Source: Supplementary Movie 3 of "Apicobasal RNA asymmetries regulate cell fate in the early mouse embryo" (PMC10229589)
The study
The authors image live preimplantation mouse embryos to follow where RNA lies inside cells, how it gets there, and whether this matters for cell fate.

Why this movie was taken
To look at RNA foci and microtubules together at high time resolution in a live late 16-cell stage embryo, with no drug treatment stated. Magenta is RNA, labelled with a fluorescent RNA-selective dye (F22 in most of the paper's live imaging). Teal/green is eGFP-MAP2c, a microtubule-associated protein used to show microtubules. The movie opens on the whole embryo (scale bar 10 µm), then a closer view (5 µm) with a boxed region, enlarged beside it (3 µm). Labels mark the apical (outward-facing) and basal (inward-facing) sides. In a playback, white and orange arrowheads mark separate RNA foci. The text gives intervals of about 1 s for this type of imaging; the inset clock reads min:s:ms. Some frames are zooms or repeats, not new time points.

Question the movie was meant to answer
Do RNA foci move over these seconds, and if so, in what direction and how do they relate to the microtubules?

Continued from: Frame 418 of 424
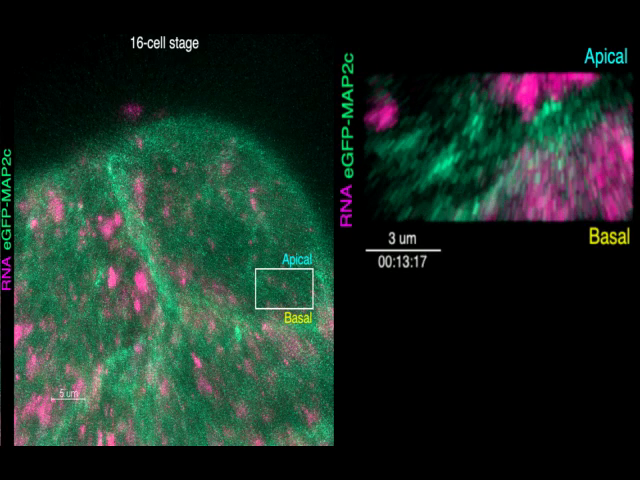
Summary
In the late 16-cell embryo, RNA sits in many foci of varied size, unevenly shared between cells. eGFP-MAP2c-marked microtubules are concentrated near cell contacts, with fainter fibres in the cytoplasm, and no spindle is evident. The opening views (frames 1–309) have no clock. Foci and contacts shift together there as the embryo is turned, turned back and magnified, and the foci return to the same arrangement whenever an angle recurs, so this is probably one recorded volume that shows architecture, not RNA dynamics. The timed region lies low in an upper outer cell, beside its flank, where an eGFP-MAP2c-rich band separates an apical-facing RNA cluster from a granular basal mass. From 0 to 1.46 s, two foci leave the cluster. Both travel about 2.7 µm by 2.92 s and 4.4 µm by 5.85 s, one behind the other. One is last seen at the region's edge at 5.85 s, the other at 7.31 s. Meanwhile the cluster and isolated focus largely stay, and both remain at 13.17 s with the basal mass. Most large foci here thus stay while two move fast, probably carried by motors on microtubules.

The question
The movie answers this partly. Some RNA foci do move over seconds: frames 313–369 show the whole trip, and the replay through frame 418 marks the same event, not a second example. The foci start at nearly 0.9–1 µm/s, average about 0.75 µm/s and keep a steady heading. Toward the edge labelled basal they gain only 1 and 2 µm, but the sideways part also leads away from the apical surface curving down the flank, so the movement is obliquely apical to basal, as the authors describe it. The path lies roughly parallel to the main eGFP-MAP2c band but beside it, in cytoplasm with weaker signal, so it is compatible with sparse microtubule tracks without showing one. Attachment, motor identity and arrival at the basal cortex are not shown, and two foci cannot establish a general direction.

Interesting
1. The two mobile foci stay about 1 µm apart, and the second follows the first's path to within about 0.2 µm once under way. They could share a track or a carrier, or ride a local flow. The joint movement is fairly secure, its cause is not. Lysosomes are a good candidate: in another movie of this study an RNA focus travels with a LysoSensor-positive body on it, and in neurons RNA granules hitchhike on lysosomes (PMC6890474). Faster imaging with lysosome markers and inert beads, with and without nocodazole or dynein inhibition, would separate these.

2. The eGFP-MAP2c-rich band holds little RNA between the two pools, and the moving foci pass beside it. It might be a barrier as well as a track. I am moderately sure of the gap, but streaking and contrast could exaggerate it. Local microtubule depolymerisation should let the pools mix if it is a barrier. MAP2 inhibits some kinesins in other systems, so a different microtubule marker should also be tried.

3. A curved eGFP-MAP2c outline encloses foci in one upper blastomere through several views. It may be a perinuclear shell around nucleolar RNA, which would mean that not all foci are transportable cargo. Another movie of this study shows RNA signal inside a dark round centre ringed by eGFP-MAP2c, which fits. Confidence is still low, because the outline was lost on zooming and no DNA is marked. DNA and nucleolar markers would test it.

